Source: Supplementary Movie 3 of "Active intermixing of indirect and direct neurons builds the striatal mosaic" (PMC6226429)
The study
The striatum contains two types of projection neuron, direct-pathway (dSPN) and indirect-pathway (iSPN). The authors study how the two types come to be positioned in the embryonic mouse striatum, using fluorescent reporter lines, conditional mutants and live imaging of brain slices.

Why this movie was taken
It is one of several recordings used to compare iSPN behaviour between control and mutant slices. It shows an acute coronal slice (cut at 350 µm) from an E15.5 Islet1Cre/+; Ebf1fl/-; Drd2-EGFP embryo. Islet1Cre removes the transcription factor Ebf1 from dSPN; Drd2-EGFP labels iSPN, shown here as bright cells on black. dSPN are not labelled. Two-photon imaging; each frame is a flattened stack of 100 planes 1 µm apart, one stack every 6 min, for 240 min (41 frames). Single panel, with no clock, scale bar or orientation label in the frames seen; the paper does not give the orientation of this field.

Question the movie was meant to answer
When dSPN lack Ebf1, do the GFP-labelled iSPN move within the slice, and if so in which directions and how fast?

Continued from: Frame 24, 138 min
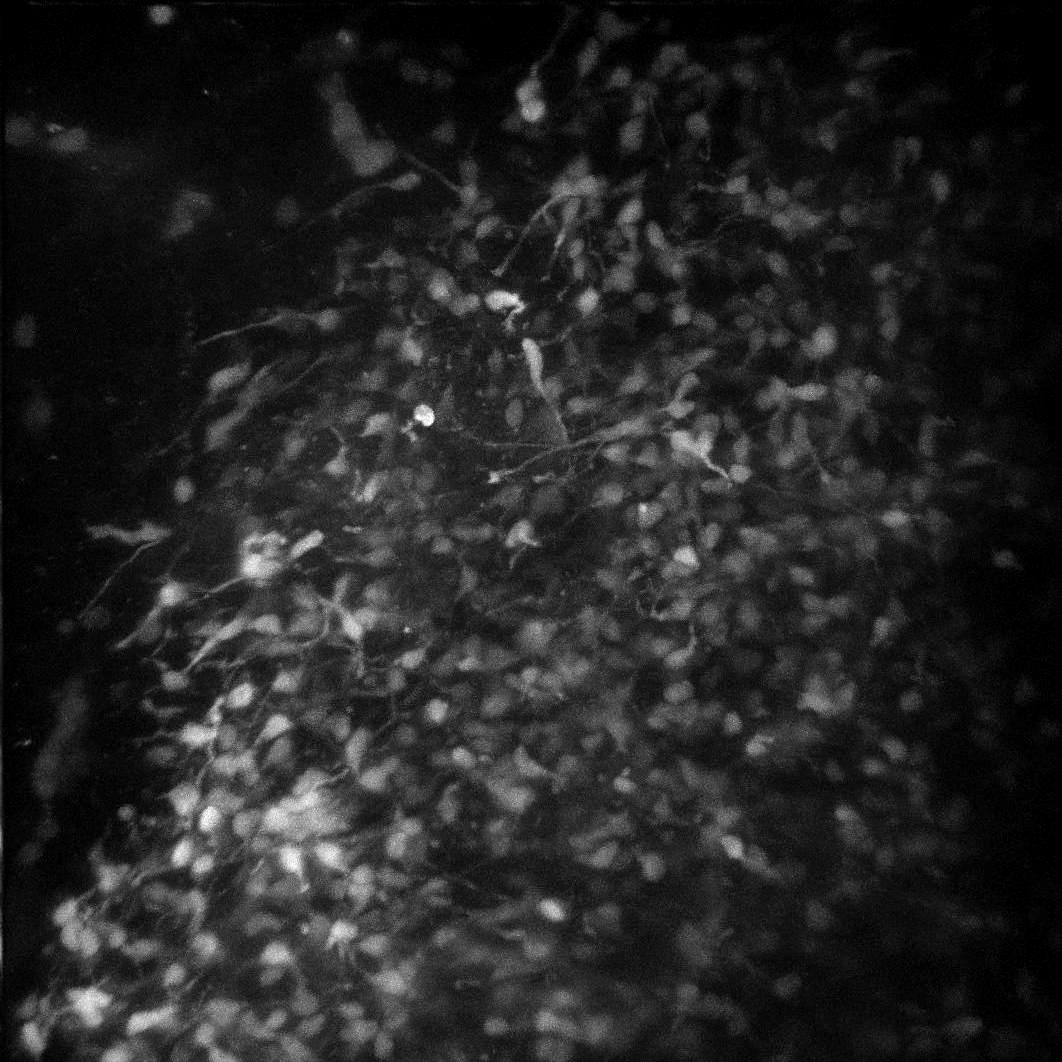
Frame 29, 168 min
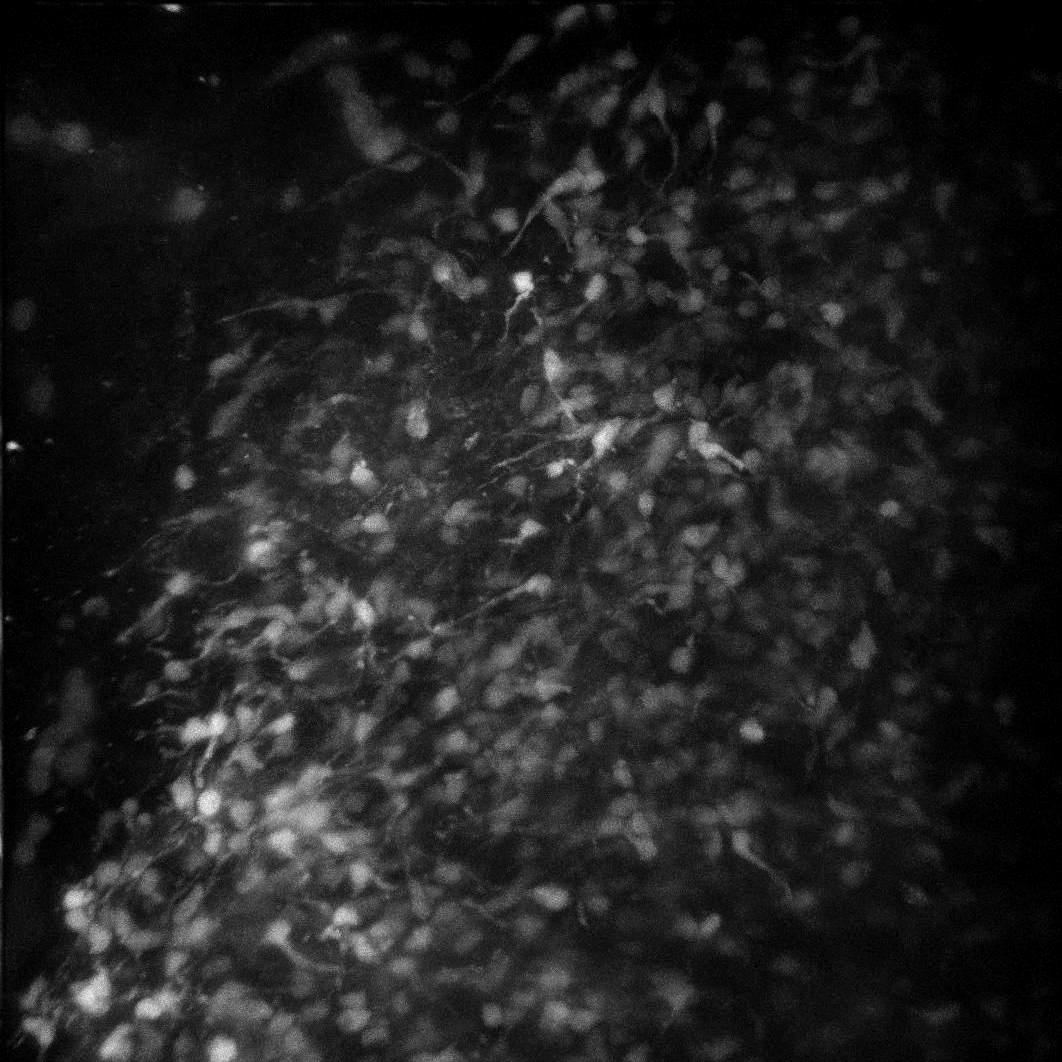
Border iSPN still take brief soma steps, and several cells deeper in now move behind processes they had built. A bright iSPN low along the border stretches toward the edge by 144 min and reaches an outer neighbour by 156 min, about one and a half soma lengths beyond slice drift. It then holds position, consistent with nucleokinesis followed by a pause.

In the upper mass, the body left behind rounds up by 150 min and then grows a process that looks forked by 168 min. This supports two separate iSPN and weakens my shed-cytoplasm alternative. The cell ahead edges closer to its junction as the process between them shortens.

Mid-mass, an iSPN lengthens a straight process toward the border from 150 min, its body stretches into it by 162 min, and the soma then advances most of its own length by 168 min. Process first and soma second is again the order. Beside it, a bright soma slides toward the border along the long branched process, covering about two soma lengths from 156 to 168 min and bending into a prong that already led off this route. A dimmer body remains behind on the process, so this is probably a separate cell sharing its path. Farther from the border, one iSPN keeps an inward process, so headings remain mixed.

A bright spherical body with beaded fragments, only drifting since about 60 min, shrinks and is lost by 156 min. It was probably a dying cell rather than a migrant.

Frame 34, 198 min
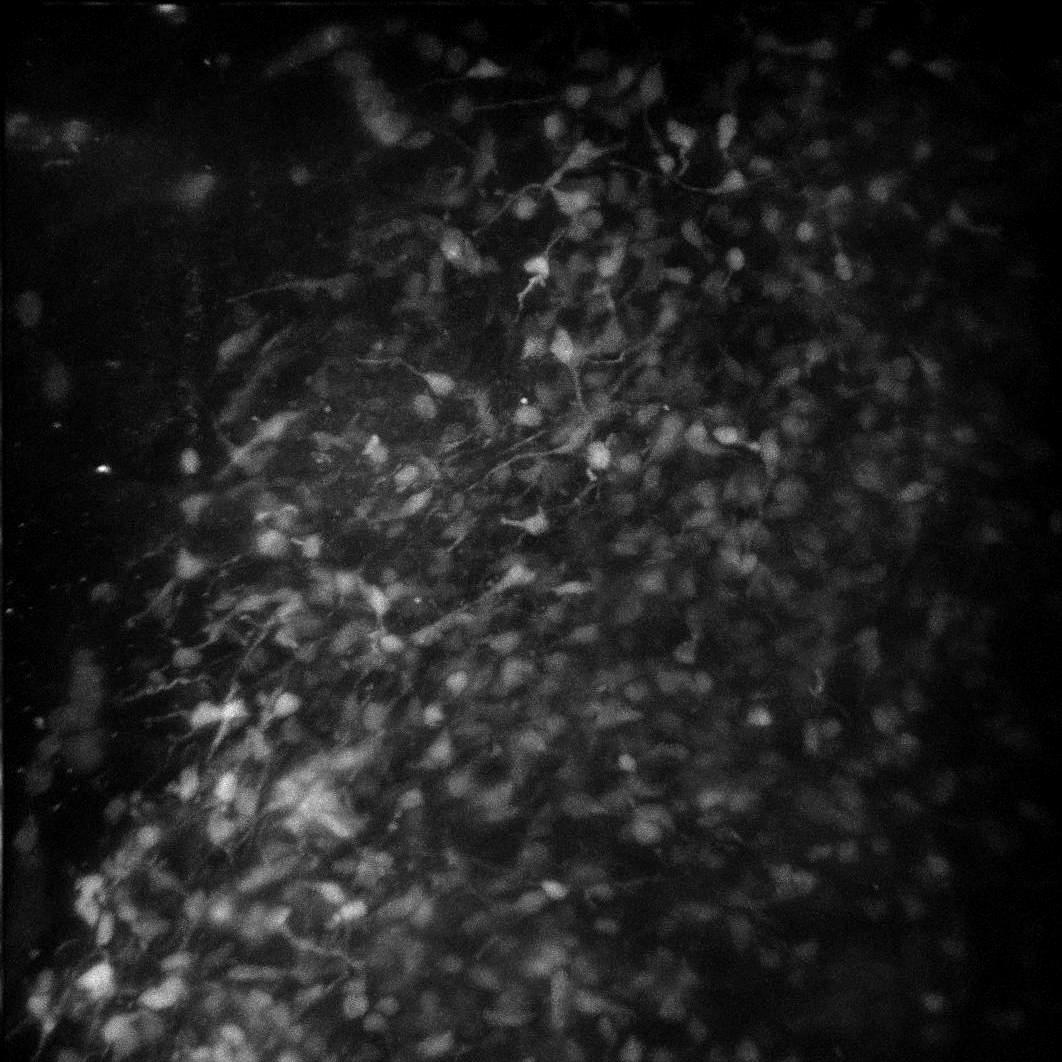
Prepared processes are again being turned into soma movement, with headings still mixed. The mid-mass iSPN with the straight border-directed process continues its advance: its soma gains about one more length beyond slice drift, moving early, stalling near 180 min, then stretching forward again between 192 and 198 min. This stop-start pattern supports process-first nucleokinesis.

High in the mass, another iSPN slides about two soma lengths down its long process by 192 min while the tip barely moves, so the process ahead shortens, as expected if it is anchored. At the upper margin, a third holds nearly still until 180 min, then jumps about one and a half soma lengths along its border-directed process by 186 min and stops. In the outer mass, a soma behind a long process seems to advance by a similar amount between 192 and 198 min, but a dim remnant stays behind, so two cells may overlap.

The bright soma that had been sliding along the long branched process leaves it between 174 and 186 min, drops about one length toward a descending process, rounds up and stops, while a dimmer body stays on the branched process.

The upper-mass body left behind keeps its process, loses only a small side twig and starts a new prong by 198 min, yet it only drifts, so probing has not led to translocation. The uppermost border iSPN, now faint, still shows no second soma step.

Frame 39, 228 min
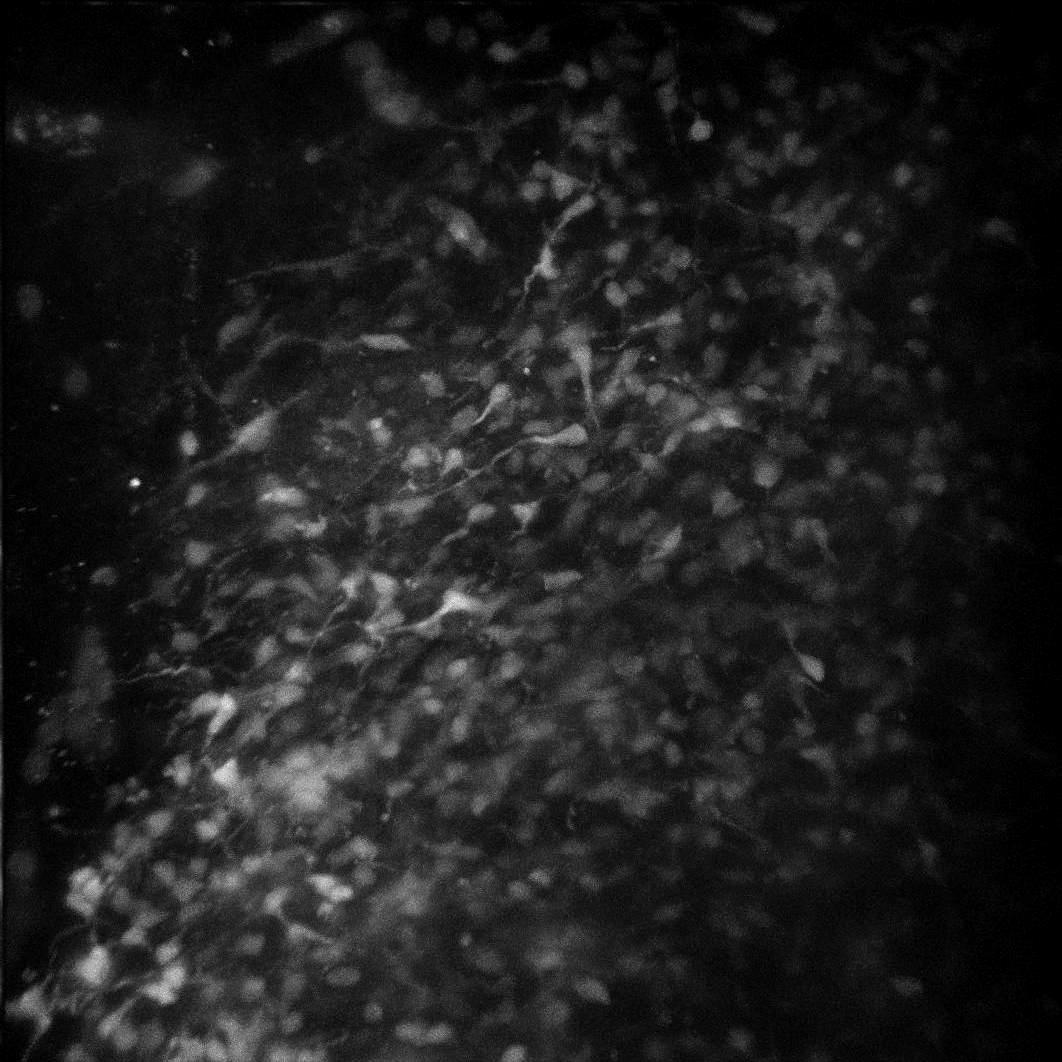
Border-directed iSPN make the clearest soma movements in this interval, while others still point elsewhere. In the outer part of the mass, an iSPN with a long process toward the border holds still until 204 min, stretches forward sharply by 210 min, stalls, then resumes from 216 to 228 min. It gains about two soma lengths beyond slice drift, another stop-start sequence fitting nucleokinesis along an existing process.

The mid-mass iSPN that had been advancing in stop-start fashion, now rounded at the base of its process, disappears between 216 and 222 min as a bright soma appears about three lengths ahead. One step of that size would be far larger than the other steps followed here, and a dimmer body already lay there, so a different cell probably brightened while the first left the imaged depth.

Elsewhere in the mid-mass, an iSPN thickens its inward process and its soma stretches into it, so headings remain mixed. Far from the border, a thin process at 216 min carries a teardrop soma from 222 min, either arriving by migration or entering the imaged depth. The uppermost border iSPN merges from about 210 min with the hazy profile beside it, so whether it moves again can no longer be seen.

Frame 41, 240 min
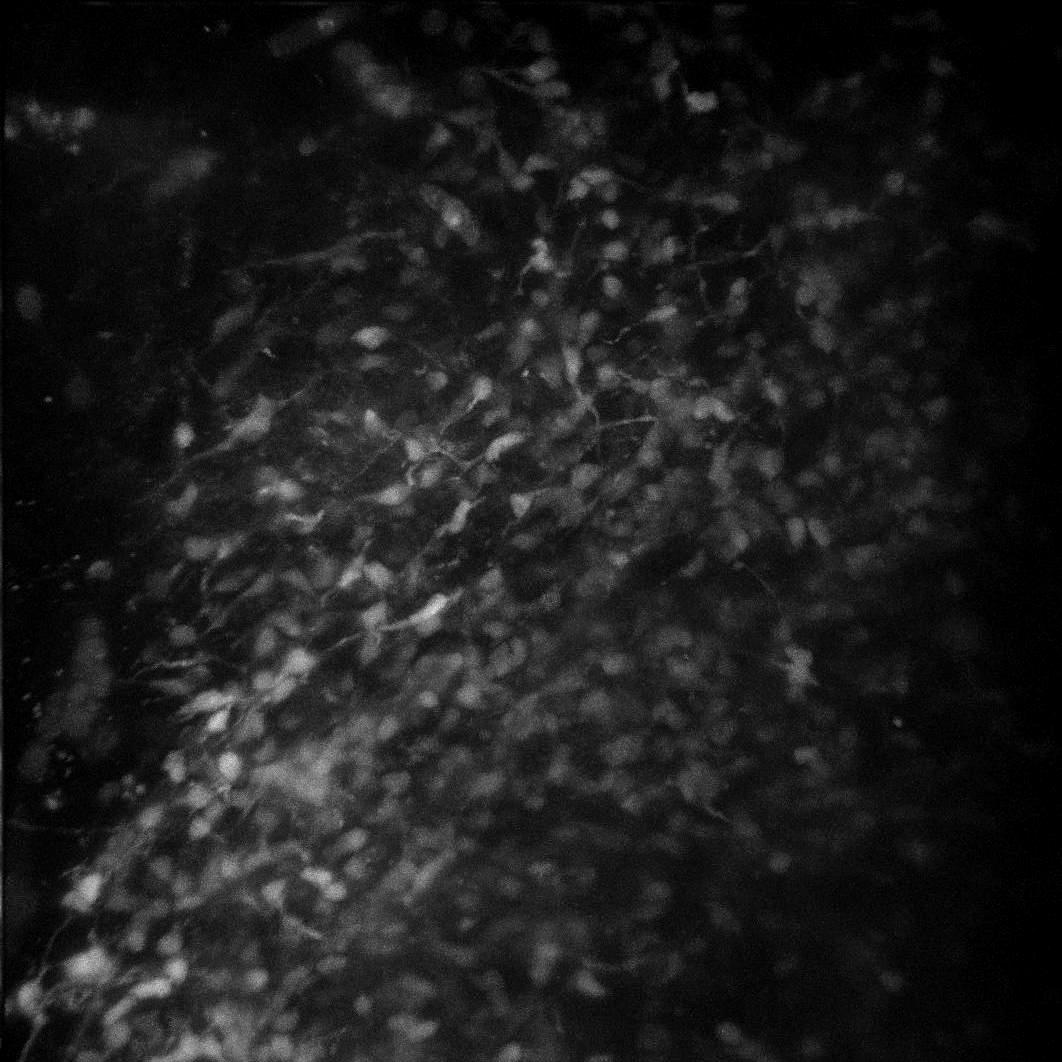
The iSPN end the recording still migrating in brief steps, the most conspicuous of them toward the border. The mid-mass iSPN with the long border-directed process stretches slightly by 234 min, then its soma advances more than one length by 240 min while the process ahead shortens. That is the expected sign of nucleokinesis into an anchored process. A nearby iSPN elongates into its shorter process and gains roughly half a soma length; a bright one closer to the border also edges forward.

The iSPN with the inward process stretches about half a soma length the other way, so headings stay mixed. The outer iSPN that recently advanced rounds up and loses most of its visible process, probably pausing. Far from the border, the teardrop cell turns irregular without advancing, perhaps renewed probing or depth overlap.

Thus iSPN can migrate among Ebf1-deficient dSPN; whether their speed or headings are abnormal requires control slices.

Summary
The striatum mixes two projection neuron types by moving young neurons through its mantle. Here Drd2-EGFP shows only the iSPN, crossing unlabelled dSPN from which Islet1Cre removes Ebf1. A moving iSPN typically extends a process first, then its soma follows into it; microtubules and actomyosin probably supply the force, but neither is imaged. iSPN began as a crowded field with processes pointing several ways (0 min). Border cells took early soma steps by 12–24 min, then mostly paused or probed. A lateral iSPN advanced toward its prepared branches at 60–66 min. An upper-mass iSPN built a process about seven soma lengths long toward the border (66–72 min), then withdrew it by 108 min without moving. A soma-like body nearby advanced along a neighbouring hooked process in two bouts (108–138 min). Two mid-mass somata moved toward the border along existing processes (156–168 min), and further stop-start advances followed (168–198 and 204–228 min), with another step at 234–240 min. Many other iSPN only drifted with the slice. Throughout, movement was individual, intermittent and mixed in heading.

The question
Partly answered. iSPN do move beyond slice drift when dSPN lack Ebf1, best shown at 0–24, 60–72, 108–138, 156–198, 204–228 and 234–240 min. They go outward to the border, along it and deeper inward. The most conspicuous late steps head for the border, but among somata followed automatically for 24 min, those displaced by more than a soma length headed almost evenly in all directions, with no late outward bias. Some of those links join different cells in this dense field. A step covers roughly half to one and a half soma lengths in 6–12 min. Assuming a 10 µm soma, that is about 25–150 µm/h during steps. The average is far lower: the uppermost border iSPN covered almost three soma lengths in 24 min and then did not step again while it could be followed, to about 204 min. No scale bar or orientation allows calibrated speeds or anatomical directions, and dimming limits late tracking. The authors' legend reports reduced speed compared with controls. This single recording cannot confirm that: automated tracks did not show a lower fraction of displaced somata than in the two control movies, but density and slice drift differ and inflate apparent movement here.

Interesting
First, probing often failed to produce movement: the upper-mass iSPN withdrew its very long process (84–108 min), the body left behind kept its process but only drifted (168–198 min), and the uppermost border iSPN made no visible second step. In culture, migrating cortical interneurons translocate about 2.5 times an hour with pauses near 31 min (PMC7642122), so this border cell's pause is long by that measure. Process growth may be necessary without being sufficient; moderate confidence. Sparse labelling with centrosome and nuclear markers, plus myosin II inhibition, would test what triggers a step.

Second, border processes tend to point outward or along the edge (0, 36, 108 min), while deeper headings are more mixed. Border cells may read a local cue or simply meet fewer obstacles; low to moderate confidence. Tracking all headings by depth in control and mutant slices, with the border identified, would test this.

Third, iSPN seemed to share a route: a bright soma slid about two lengths along another cell's long branched process (156–168 min), then left it down a side prong (174–186 min), while a dimmer body stayed on it. Neurons may crawl along one another, but flattening 100 µm of depth could create this; low confidence. Multicolour sparse labelling viewed in unflattened stacks would decide.

